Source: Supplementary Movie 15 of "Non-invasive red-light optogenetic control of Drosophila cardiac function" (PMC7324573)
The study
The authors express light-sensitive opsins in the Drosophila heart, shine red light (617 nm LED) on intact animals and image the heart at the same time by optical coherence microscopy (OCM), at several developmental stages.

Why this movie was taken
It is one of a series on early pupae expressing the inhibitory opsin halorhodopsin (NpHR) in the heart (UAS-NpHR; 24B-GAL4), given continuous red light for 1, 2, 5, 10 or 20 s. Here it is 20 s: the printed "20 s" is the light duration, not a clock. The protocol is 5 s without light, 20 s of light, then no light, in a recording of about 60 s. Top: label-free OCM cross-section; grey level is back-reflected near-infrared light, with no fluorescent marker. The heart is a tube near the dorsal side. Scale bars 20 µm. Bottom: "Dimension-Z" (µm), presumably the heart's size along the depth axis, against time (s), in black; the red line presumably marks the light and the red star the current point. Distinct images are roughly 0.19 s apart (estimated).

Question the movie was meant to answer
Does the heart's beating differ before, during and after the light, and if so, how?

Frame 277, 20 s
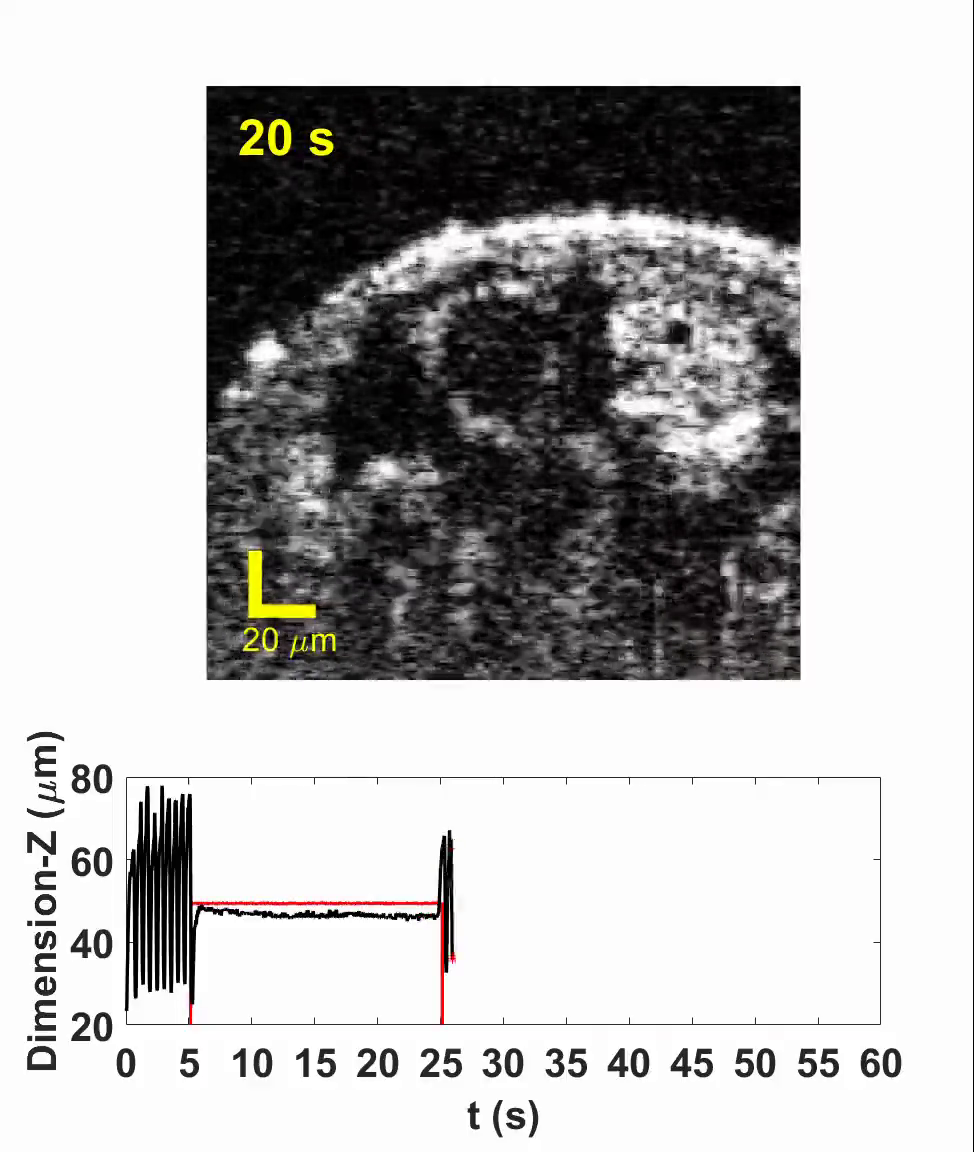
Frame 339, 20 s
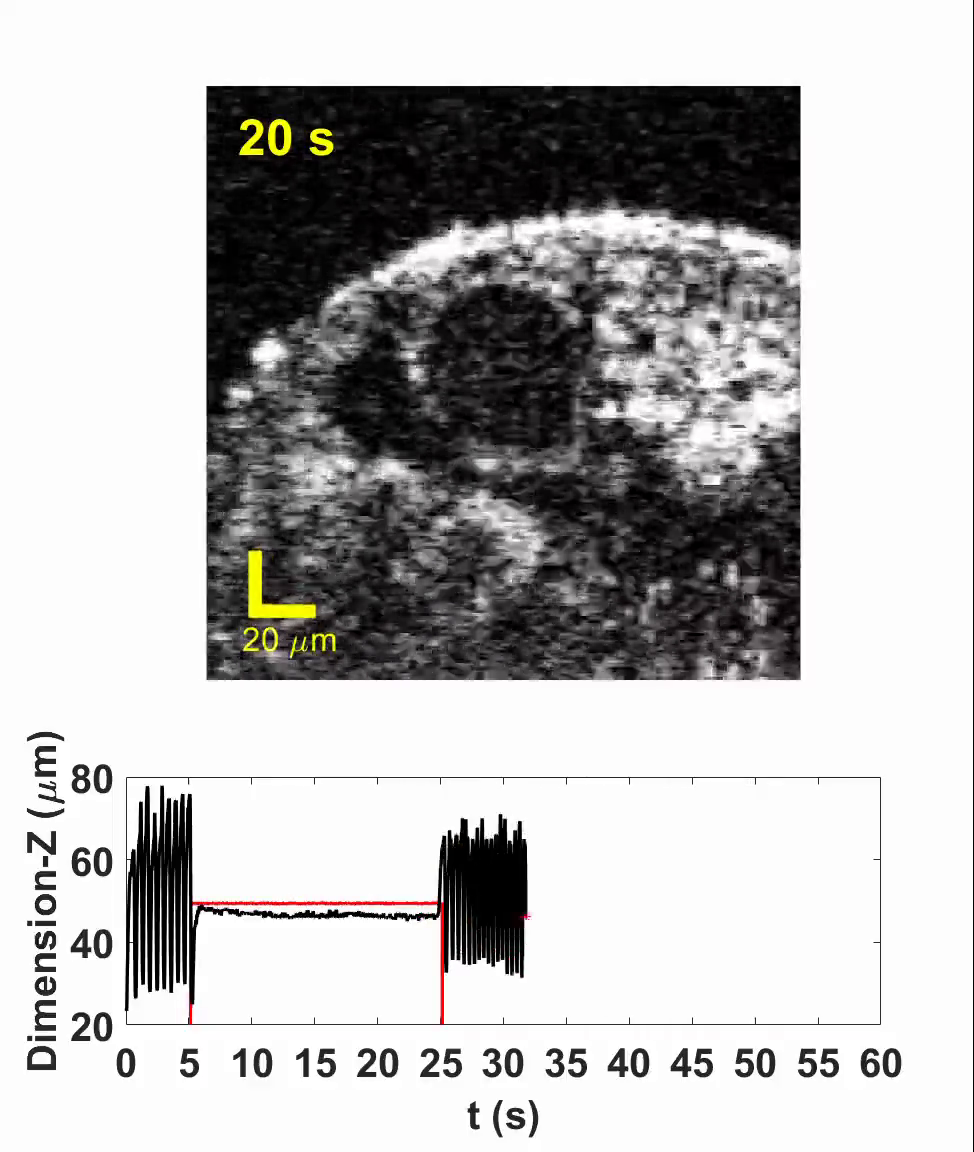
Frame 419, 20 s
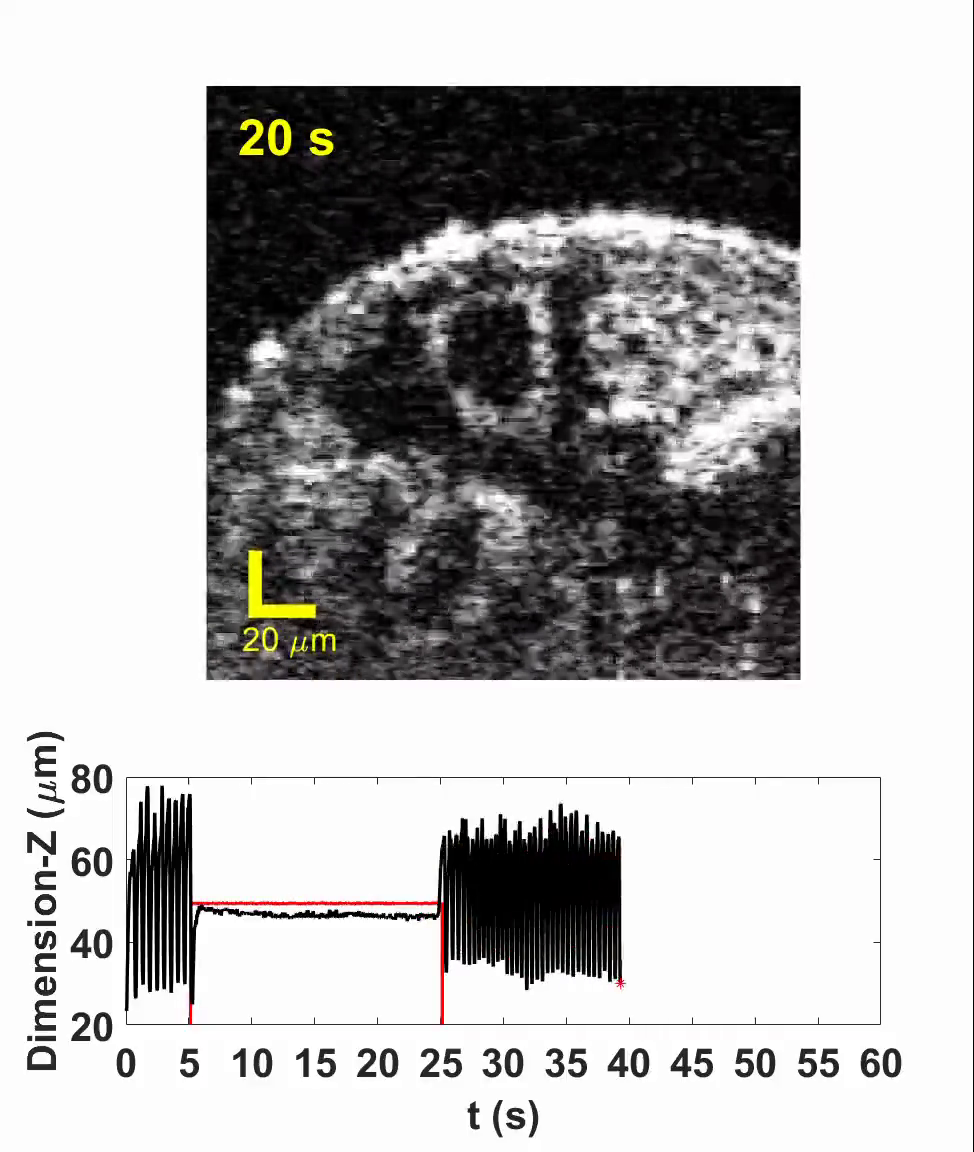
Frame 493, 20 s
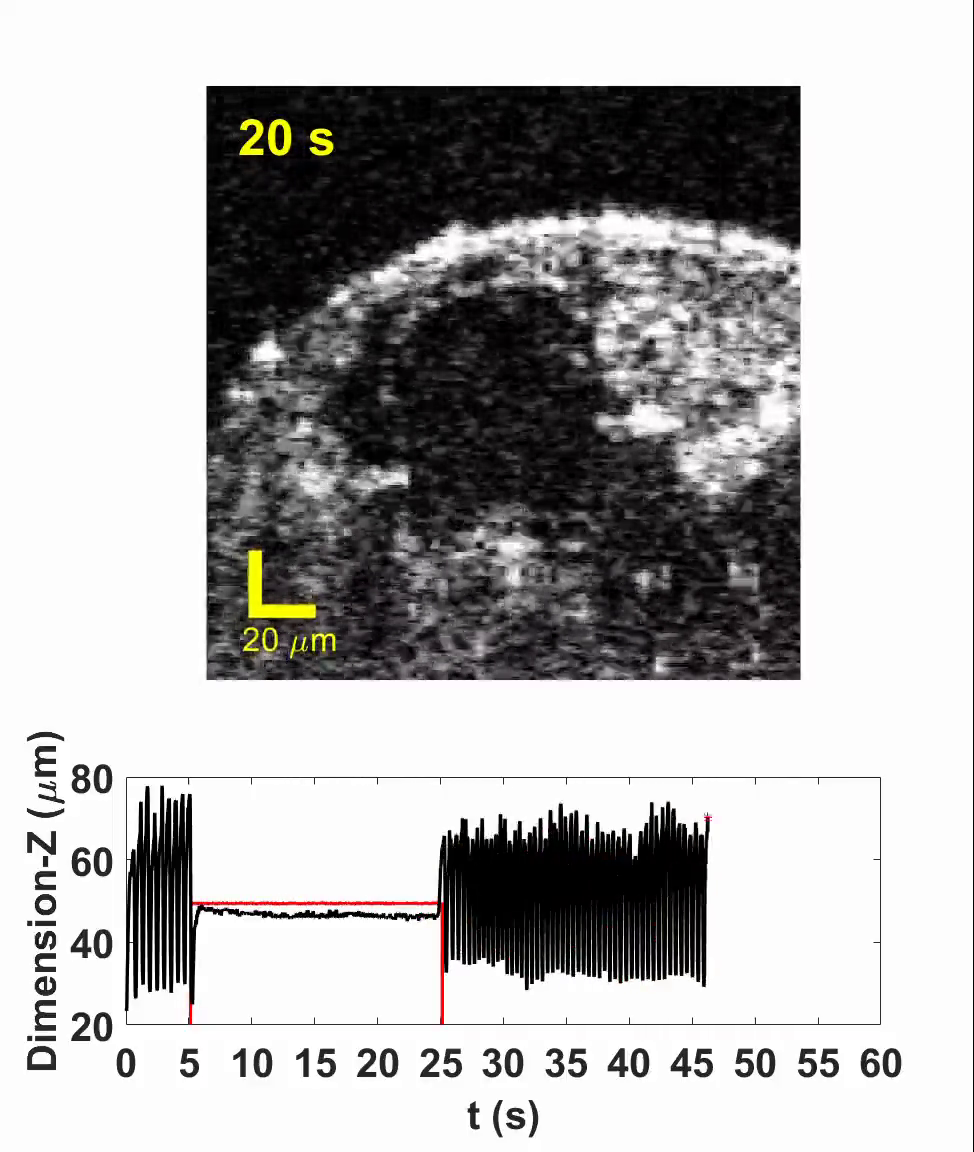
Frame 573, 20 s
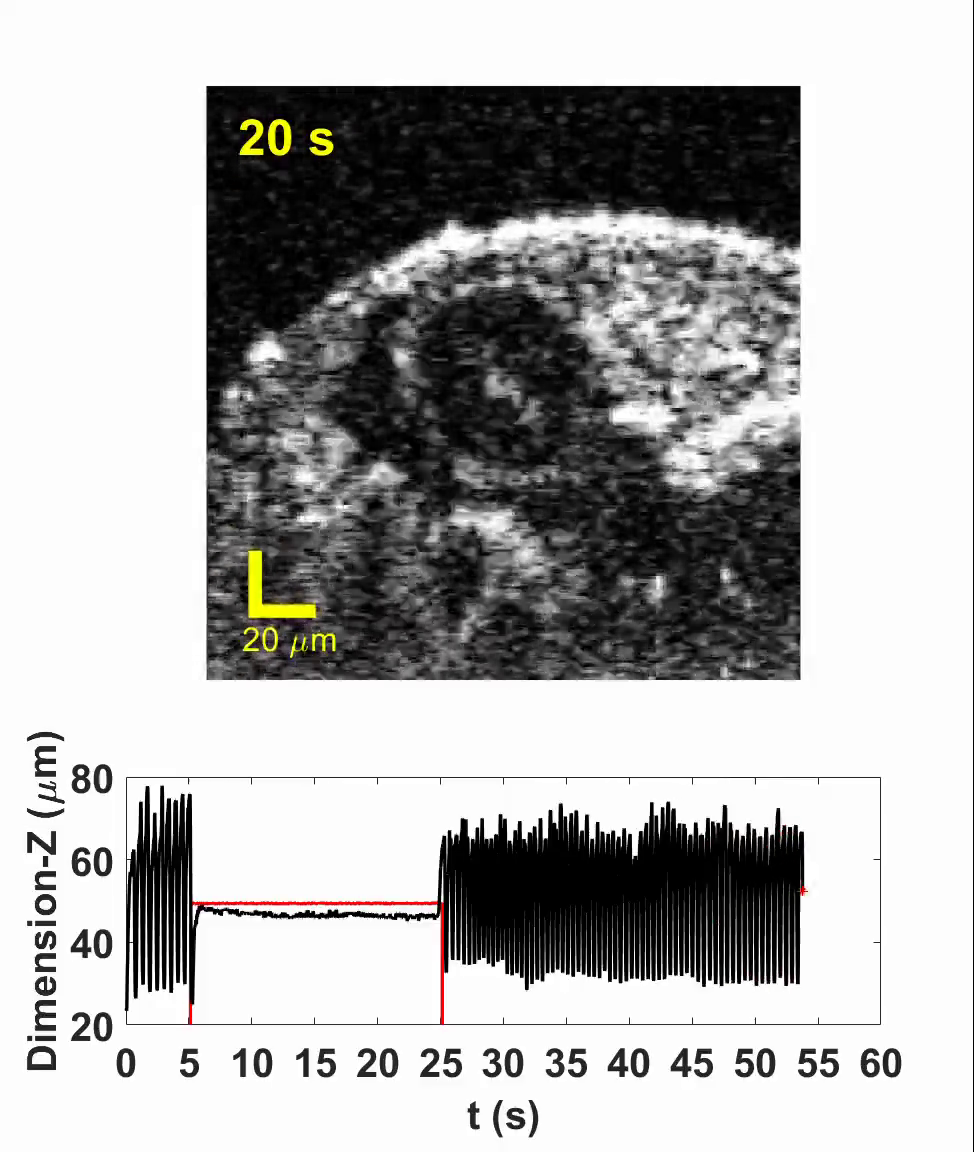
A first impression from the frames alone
After arrest the heart overshoots its earlier rate, then slows over tens of seconds. Seen: the heart beats at about 1.8/s before the light, peaks near 2.7/s at about 27-31 s, and falls to about 2.1/s by the end. Established: a halorhodopsin pump stops within a fraction of a second in the dark, so pumping itself cannot drive an excess this long. Inference: the pacemaker cells carry a memory of the arrest, such as loaded chloride, altered potassium, changed calcium stores, or recovery of pacemaker channels from inactivation. The earlier notes found a smaller overshoot after shorter light, which suggests the effect grows with dose. A single baseline of 5 s leaves room for drift or warming.

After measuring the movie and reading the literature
Stopped fly heart restarts fast, then slows
After light had held a fly pupa's heart still for 20 seconds, it restarted, sped up to about one and a half times its earlier rate within four seconds, and slowed over tens of seconds, which the source paper already reports and plots.

The cause of this effect cannot be tested here: no movie shows an opsin-free animal, and none stops the heart by another means. What can be tested holds. The heart of this early pupa, held still by 20 s of red light through the chloride pump halorhodopsin, restarts into a fast rhythm. It beat at 1.82/s before the light, reached 2.69/s (148%) 3.8 s after light-off, and was at 2.12/s (116%) at the end. It does not start at its fastest: intervals shorten from 0.50 to 0.36 s over the first seven beats. The raw images, without the printed trace, follow the same course, from 1.78 Hz to 2.66 and down to 2.14 Hz, and fall quiet during arrest. The peak lies at their sampling limit, so its exact value rests on the trace.

A clear rise appears in 4 of the 6 NpHR early-pupa movies, and passes the paper's 120% limit in 3. Peaks are 110, 108, 115, 125 and 148% for 1, 2, 5, 10 and 20 s, one movie each. The first two are no more than picking a maximum could give. Movie 6 goes from 1.89 to 3.45/s after 10 s of light and falls to 2.6/s within 10 s; its caption gives a higher resting rate of 2.2 Hz, which still leaves an overshoot. Against a simple rebound, the 2, 5 and 10 s movies begin with slow or paused beats.

None of this is new. The paper gives it a section and Fig. 5: about 150% and 25.4 s in this fly, and mean overshoots of 130, 141 and 177% for 5, 10 and 20 s in 18 flies. The movie descriptions repeat it.

The first reader's interpretation is therefore partly supported. Growth with duration is shown, mainly by the paper's 18 flies. Light or heat alone is made unlikely by one wild-type early pupa in Fig. 4b, unchanged under 10 s of light, but not excluded for 20 s. The carrier is inference. Chloride loading with rebound potassium is known for halorhodopsin in mouse cortical slices; pacemaker currents, calcium stores or stopped circulation remain possible. In larvae of the same cross, the passages I read mention a return of the rate but no overshoot.

Useful next steps are opsin-free pupae under 20 s of light and arrest without a chloride pump. This is a real effect, already published, and scores low as a discovery.

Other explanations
1) LED warming (about 7%): for, slow decay and growth with duration; against, one wild-type early pupa unchanged under 10 s light (Fig. 4b) and a rate still climbing 3-4 s after light-off. Not tested at 20 s; recovery runs used each fly's minimum effective power. 2) Baseline drift or spontaneous change (about 5%): for, only 5 s baselines, final rates of 94-116% across movies, a late dip in the 5 s movie and an irregular baseline in movie 6; against, time-locking to light-off and n=18. 3) Sampling or plotting artefact (about 2%): the raw pixels follow the same course and fall quiet in arrest, though their peak sits at Nyquist. 4) Reflex, metabolic or stretch response to stopped circulation rather than pumped ions: a rival inside the leading explanation, not excluded. The authors liken recovery to that after exercise without testing it.

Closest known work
PMC7324573 (source, opened): the same effect in full, in 18 flies; no ionic mechanism in the passages read. PMC6789470 (opened in part): same eNpHR stock x 24B-GAL4 in larvae; light stops the heart and the rate returns in the dark; the passages read mention no overshoot or dose of duration. PMC10400552 (opened in part): in mouse cortical slices, 90 s halorhodopsin leaves a rebound surge of extracellular K+ far larger than archaerhodopsin; a mechanistic lead in another tissue. PMC10710430 (opened in part): same opsin stock, other driver; no overshoot in the passages read. Left as new: only descriptive details, the gradual build-up of rate and a temporarily smaller contraction, and an unremarked overshoot in movie 6.

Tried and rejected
A check beat counts (a row band that split beats) are not used, and its raw-pixel test failed its own control (2.50 Hz during arrest); a check repeats it with a fixed pattern and passes. A check missed beats at 27-32 s in movie 15; a check recovers them. Movie 6 attempts in checks failed with errors; a check counts it. Whether the five recovery movies come from one pupa, and in what order, could not be told.

